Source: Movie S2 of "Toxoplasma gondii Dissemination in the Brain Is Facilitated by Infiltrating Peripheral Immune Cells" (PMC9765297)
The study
The authors infect mice with the parasite T. gondii and use two-photon time-lapse microscopy through a cranial window in living animals to follow single parasites and parasite-containing cells in and around the blood vessels of the brain during acute infection.

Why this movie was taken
It is part of the first description of parasites in the infected brain. The mouse expresses eGFP-claudin-5, a tight junction protein fusion under the endothelial Tie2 promoter (green, outlines blood vessels without filling the lumen). It was infected by intraperitoneal injection with type II T. gondii tachyzoites expressing tdTomato (red); the paper identifies the red object as a parasite vacuole inside an infected cell. The host cell itself carries no label. Imaged 7 days after infection, one frame every 0.5 to 1 min, about 7 min in total. Single panel; no clock or scale bar is visible in the frames supplied.

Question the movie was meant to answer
Where is the red parasite signal relative to the green vessels, and does its position or shape change over time?

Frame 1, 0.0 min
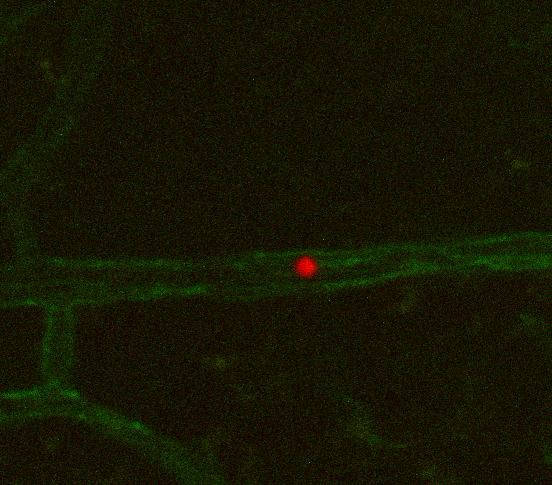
Endothelial cells line these cortical vessels and seal to one another with tight junctions that form part of the blood-brain barrier. eGFP-claudin-5 traces those seals as paired wall lines with a dark lumen between them, plus strands running along the vessel axis where neighbouring endothelial cells probably abut. In the main vessel and its connecting branch these lines look continuous, with no obvious gap, although at this resolution that does not test leakiness.

Toxoplasma tachyzoites replicate inside a host cell, within a parasitophorous vacuole. By day 7 of infection the parasite has spread from the peritoneum to the brain, and it could be carried there in a blood leukocyte, travel free, or grow in the endothelium itself. The movie asks which side of the wall the parasite occupies and whether it stays there.

At the start, one tdTomato-filled vacuole lies within the vessel outline, nearer one wall. It is compact and round, unlike a lone crescent-shaped tachyzoite, and no other parasites show in the surrounding tissue. Its sharp outline suggests that its host cell is held against the wall rather than swept along by the blood. That host could be an adherent or crawling leukocyte or an endothelial cell; being unlabelled, it cannot be identified from a single plane.

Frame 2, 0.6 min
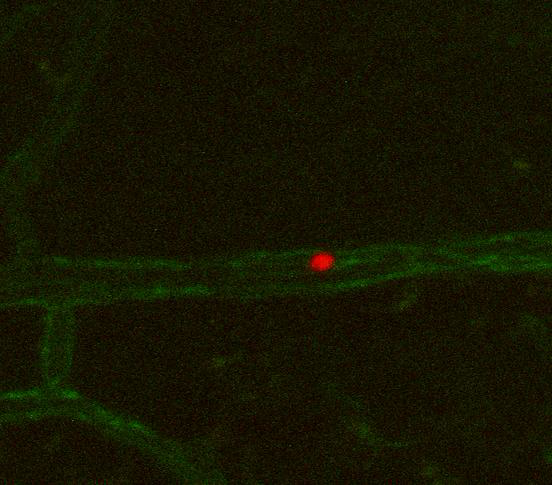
The infected cell is travelling along the inside of the vessel, carrying its parasite vacuole with it. In a little over half a minute the vacuole advances by most of its own diameter along the vessel axis, while the claudin-5 walls, side branch and surrounding tissue stay nearly in place, so tissue drift does not explain the shift. It remains between the wall lines, close to the same wall.

If the vacuole is several micrometres across, this is probably around ten micrometres a minute: far slower than free transport in blood, but typical of leukocytes crawling on endothelium through integrin adhesion in other vessels. That favours a crawling leukocyte over an infected endothelial cell, whose junctions would anchor it. Slow, passive dragging by flow remains possible, and the flow direction is unknown.

The vacuole is now slightly oval along its path, perhaps squeezed or turned as its host moves, although movement during the scan could also distort it.

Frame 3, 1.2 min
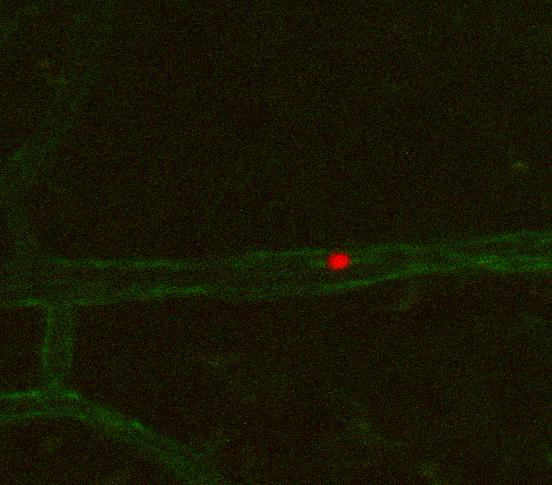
The infected cell keeps moving the same way along the vessel, at the same pace. Its vacuole advances by most of its own diameter again and stays inside the outline, close to the same wall. Two equal steps in a row fit sustained crawling, with adhesions probably forming at the front and releasing at the rear. Smooth dragging by flow would look alike at this sampling.

The vacuole now overlies the place where a claudin-5 strand lay just ahead of it, with strand visible on both sides, so its host has probably moved along or over an endothelial border. It has not stopped there, and nothing protrudes beyond the wall. Leukocytes in other vessels often probe such borders before crossing, but no crossing is visible here. The stretch of strand ahead is only slightly dimmer while other strands are not, which gives no case for junction loss.

The vacuole is still oval along its path, about a third longer than wide, much as in the last frame. A steady pull or squeeze on the host, or movement during the scan, could each give this; parasite growth is far too slow to do so.

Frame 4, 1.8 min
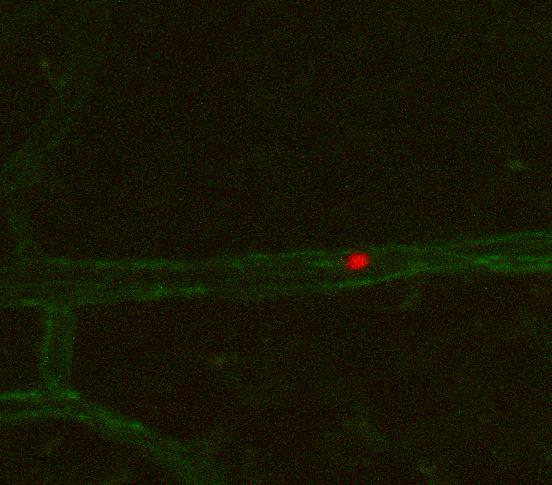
The infected cell keeps crawling the same way along the endothelium, and the vacuole advances by nearly its own diameter, a little further than in the last step. Three steps without a pause or reversal show that the host stays mobile while carrying the parasite. This steadiness fits directed crawling, but also slow dragging by flow, so it does not separate the two.

The vacuole still lies over the claudin-5 strand, now covering its brightest, forward part, while the part it covered before is visible again behind it at its earlier brightness. The strand runs along the vessel axis, so the host has probably travelled along this endothelial border rather than across it, with no visible disruption of the junction. The border could guide it, or both may simply follow the vessel.

The vacuole remains inside the walls, close to the same side, as the vessel begins to taper. It is still oval, now slightly slanted, the most elongated so far, which could reflect its host turning or movement during the scan. Its size is essentially unchanged, as expected: tachyzoites take hours to divide.

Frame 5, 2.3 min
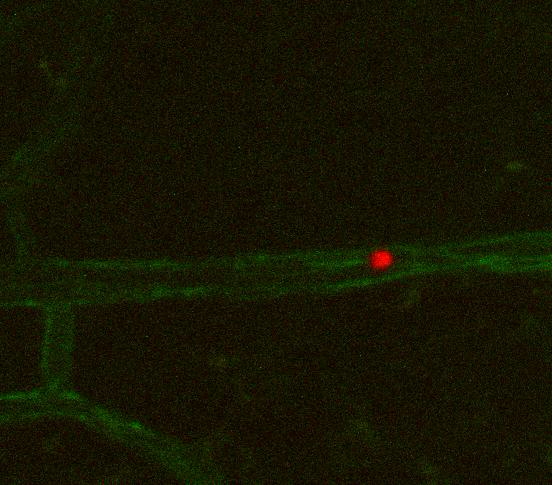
The infected cell continues along the endothelium without pausing. Its vacuole advances by slightly more than its own diameter, so the narrowing vessel has not slowed it. The vacuole now fills more of the local width between the claudin-5 walls, yet neither wall bulges visibly. It is rounder than in the last three frames, so its oval outline was temporary and gives no sign of lasting squeeze. The unlabelled host body may be larger, so its own fit in the lumen is unknown.

The vacuole has now cleared the claudin-5 strand, whose whole length is visible again and reaches almost to its trailing edge. The strand is as bright as before the cell came, so passage along this endothelial border left no visible mark on the junction.

The vacuole remains inside the vessel outline, with no visible crossing. Crawling still fits best, but slow dragging by flow is not excluded.

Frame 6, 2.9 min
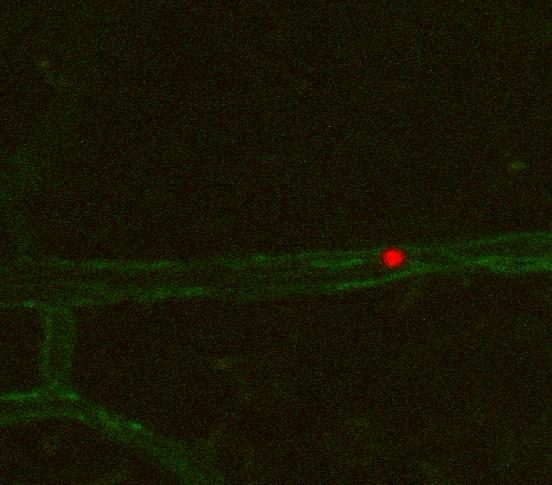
The infected cell has slowed as it nears the place where claudin-5 strands converge and cross ahead of it, probably a narrowing or fork. Its vacuole advances only about half its own diameter, against slightly more than one in the last step, so narrowing may now matter after all. The host may be gripping the endothelium more firmly, or its unlabelled body may be meeting resistance. Blood speeds up through a narrowing if total flow is unchanged, so slowing mildly favours adhesion over free dragging, although wall friction or divided flow could also brake a passive cell. The frame interval varies, so one short step is weak evidence.

The vacuole stays round and inside the walls, nearer the same side, with no sign of crossing or squeezing. It has left the visible end of the claudin-5 strand, which has not extended after it. That weakens my suggestion that this border guides the host, unless the strand continues out of focus.

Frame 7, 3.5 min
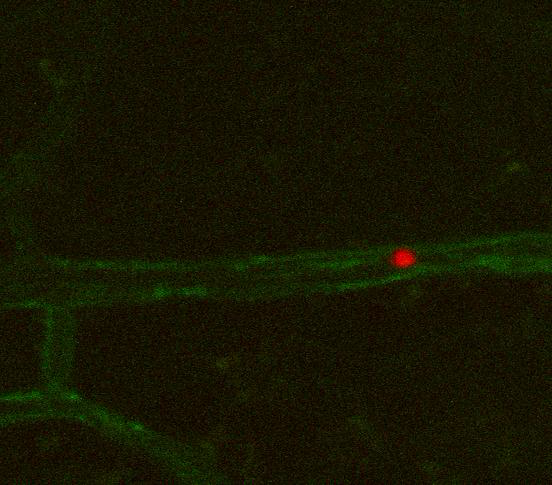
The infected cell keeps moving the same way but stays slow: its vacuole again advances about half its own diameter, roughly half the earlier pace. A second short step makes real slowing more likely than uneven frame timing alone. Because the opposite wall converges here, the vacuole now takes up much of the visible width and sits closer to midway, though still nearer the wall it has followed. Its larger, unlabelled host probably touches more endothelium, which could add adhesion or simple drag; neither can be separated here.

Ahead of the vacuole, the walls run on as two separate lines with a lumen between them, and no second vessel leaves there. This weakens my suggestion of a fork: the crossing strands were probably endothelial borders on the vessel's curved surface.

The vacuole remains compact and inside the vessel outline. It shows no marked squeezing or crossing, and neither wall is visibly broken.

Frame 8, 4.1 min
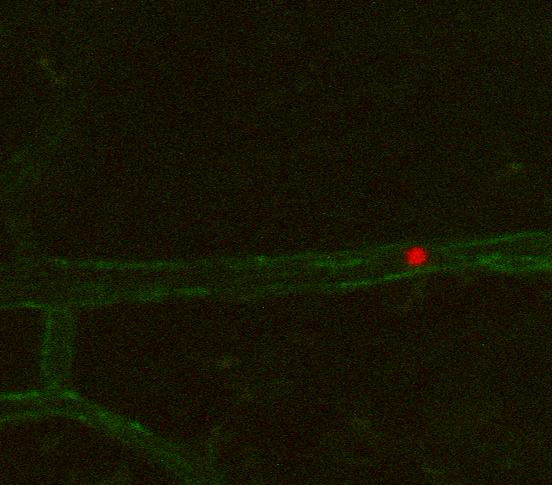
The infected cell is still moving the same way at its slower pace, its vacuole advancing a little over half its own diameter. Three similar short steps suggest it has settled to a lower speed rather than braking progressively, so its host is not lodging in this narrower segment. A crawling leukocyte could do this by gripping more endothelium at once and so releasing its adhesions more slowly, but friction on a passively pushed cell would look much the same.

The vacuole is round, and a thin dark gap separates it from the converging claudin-5 wall, while its other edge nearly meets the wall it has followed from the start. The cell probably still keeps to its original side. Both walls run past it without a bulge or visible break, and nothing shows crossing. The axial strand ends further behind it, giving no new support to border guidance.

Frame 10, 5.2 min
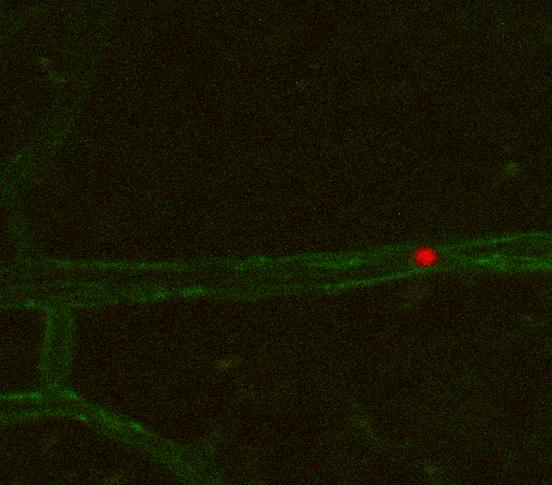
The infected cell is still creeping through the narrowest-looking part of the vessel, its vacuole advancing about half its own diameter, much like each of the last three steps. The image between this one and the last is an exact repeat, so it records neither a pause nor any movement. If only one imaging interval really passed, the pace is close to the slow pace since 2.9 min; if two passed, the cell slowed or paused. The movie cannot tell which, so my view that it had settled to a lower speed still stands.

The claudin-5 lines are here only about one vacuole diameter apart, so the larger, unlabelled host probably meets endothelium on more than one side. It keeps moving, which argues against firm wedging, but tighter adhesion and friction on a pushed cell remain equal explanations.

The vacuole stays fairly round, and both walls continue past it without a clear bulge or break. Behind it, near where the vacuole began, the wall it followed now lies about one fifth of a vacuole diameter further in than at the start, while the wall opposite has hardly moved. The endothelium may have relaxed after the host left, or the focal plane may cut this curved wall differently.

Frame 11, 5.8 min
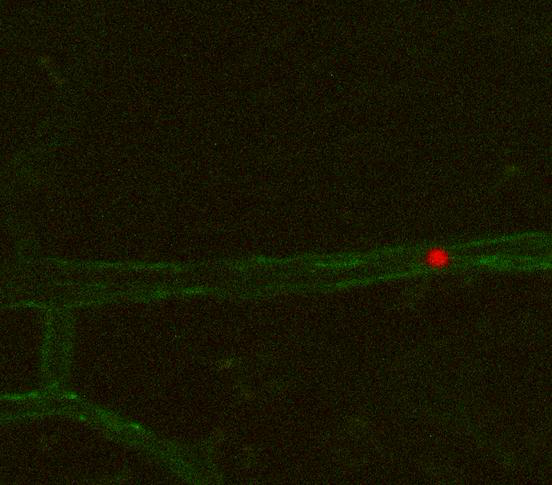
The infected cell is still moving through the narrowest-looking part of the vessel at its slow pace. Its vacuole advances a little over half its own diameter, within the range of the steps since 2.9 min, while the side branch barely shifts. The cell therefore keeps going with the walls closest around it, which speaks against wedging. It has not clearly sped up: the length of the interval before this one is uncertain.

A crawling leukocyte could keep such a pace by continually renewing its adhesions on the surrounding endothelium. A passively pushed cell held back by friction could also creep at this rate, so the pace does not settle the mechanism.

The vacuole stays compact and fairly round between the converging claudin-5 walls, with no visible bulge, lasting break or protrusion beyond them. Ahead, the walls separate again, so its unlabelled host may soon have more room. The parasite is still being carried along the vessel, with no visible exit into brain tissue.

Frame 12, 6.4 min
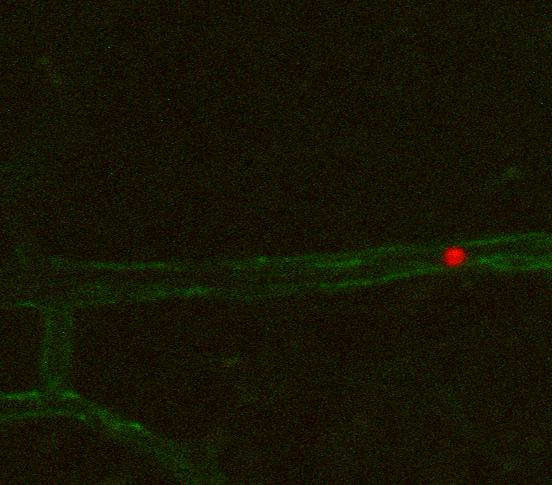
The infected cell speeds up as it comes to the end of the narrowest-looking segment. Its vacuole advances by most of its own diameter, its longest step since the slowdown began at 2.9 min and close to the pace of the first two minutes, while nearby claudin-5 strands barely shift. The spacing between the walls has hardly increased yet, so narrowing alone may not set the pace. A crawling leukocyte could be releasing its adhesions faster again, but one step is limited evidence, and a passively pushed cell slipping free could look similar.

The vacuole remains fairly round, so the passage does not visibly squeeze the parasite compartment. It now covers the strand that slants from the wall it has followed toward a bright, splitting strand ahead, probably endothelial borders, so its host has again moved over a border without stopping.

The opposite wall is visible almost up to its trailing edge, including alongside the stretch it has just left, and the wall it has followed runs on clearly ahead of it. Neither shows a new gap or a protrusion, and no crossing is visible.

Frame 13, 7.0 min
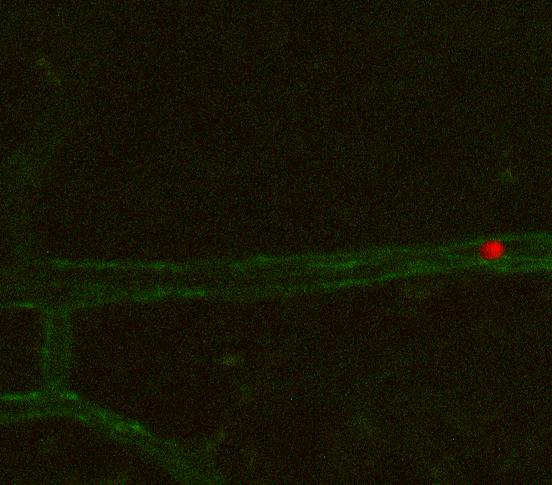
The infected cell speeds up sharply as it leaves the narrowest-looking segment. Its vacuole advances by about two of its own diameters, more than twice the last step and the longest of the movie, while the side branch stays nearly in place. Its host has probably loosened its hold on the endothelium. A crawling leukocyte could do this by releasing adhesions faster, but partial detachment and a push from flow fit as well, so this burst slightly weakens the case for crawling alone. Uneven frame timing could exaggerate the burst.

The vacuole now lies between the splitting claudin-5 strand and the wall it has followed from the start, almost touching that wall. The wall turns outward here and the vacuole turns with it, so its host has probably stayed against the same side throughout. This fits lasting contact with the endothelium, whether active or passive. The vacuole is slightly oval along its path, from its host's shape change or from movement during the scan.

Behind it, both walls run through the stretch it just left without a visible break. After seven minutes the parasite has travelled far along the vessel, always within its outline, with no visible entry into brain tissue.

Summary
Endothelial cells joined by claudin-5-rich tight junctions form the vessel wall, part of the barrier between blood and brain. Inside their outline, an unlabelled infected cell carries a *T. gondii* vacuole along the vessel for between nine and ten vacuole diameters in 7 min, always in the same direction and close to the same wall.

From 0 to 1.8 min the vacuole moves steadily, at roughly one and a half diameters a minute, with a slightly longer step to 2.3 min. From 2.9 to 5.8 min, as the walls converge, it takes shorter steps of about half a diameter. The image between 4.1 and 5.2 min is an exact repeat, so a pause there can be neither shown nor excluded. Steps lengthen at 6.4 min, and the last one, to 7.0 min, covers about two diameters as it leaves the narrow stretch.

This travel fits an adherent leukocyte crawling on endothelium, but slow dragging by flow is not excluded. Patrolling monocytes in other microvessels crawl in loops, independently of flow, and in large vessels mostly with the flow (PMC8485030), so a straight path does not identify the host or its mechanism. The walls show no visible break or clear bulge.

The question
The parasite vacuole lies within the vessel outline in every frame and moves along the vessel axis, while the side branch stays nearly fixed. The movie answers the position change clearly: compare 0.0, 1.8, 3.5, 5.2 and 7.0 min.

The vacuole's shape changes little. It is round at 0.0 min, about a third longer than wide from 0.6 to 1.8 min, and rounder from 2.3 min on, possibly from host movement or from motion during the scan.

Location is answered only partly. A single plane cannot exclude a position above or below the lumen, or in a perivascular space, although travel between the walls favours the lumen. The host's identity, and its own shape, remain unanswered. In the study's Movie S6, a CD45-labelled infected cell inside a brain vessel is roughly three vacuole diameters across; a host of that relative size would touch both walls here. Its vacuole moves about 0.3 diameters a minute and reverses, so the present cell is faster and more directed.

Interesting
1. The infected cell slows in the narrow stretch (2.9–5.8 min), then speeds up at its end. Its host may gain adhesive contact there, or simply meet friction. The change in step length is clear, but exact speeds are limited by uneven frame timing and its cause is uncertain. Labelling leukocytes and plasma, measuring flow, and blocking integrins would separate these.

2. The vacuole stays compact while nearly spanning the narrow outline. The parasite cargo may therefore not limit passage, with the softer host deforming around it. Confidence is moderate for shape, low for mechanics, because depth is unseen. Fast z-stacks with a labelled host membrane, comparing vacuoles of different sizes, would test this.

3. The followed wall near the vacuole's starting place moves inward by about one fifth of a vacuole diameter between 1.2 and 5.2 min, after the cell has left, and partly returns by 7.0 min; nearby stretches and the opposite wall move less. The endothelium may relax once the host no longer presses on it, or focus may shift on a curved wall. Confidence is low. Fast z-stacks with labelled plasma and host would tell.

4. Faint extravascular bodies on opposite sides of the vessel shift gradually by about half and four-fifths of a vacuole diameter, in different directions, between 0.0 and 7.0 min, while the side branch hardly moves. They signal in both channels, so they are probably autofluorescent. They could be motile brain-resident cells or processes, but tissue deformation or a focus change could explain this. Confidence is low. Microglial and perivascular macrophage reporters, with registered z-stacks in infected and uninfected mice, would tell.

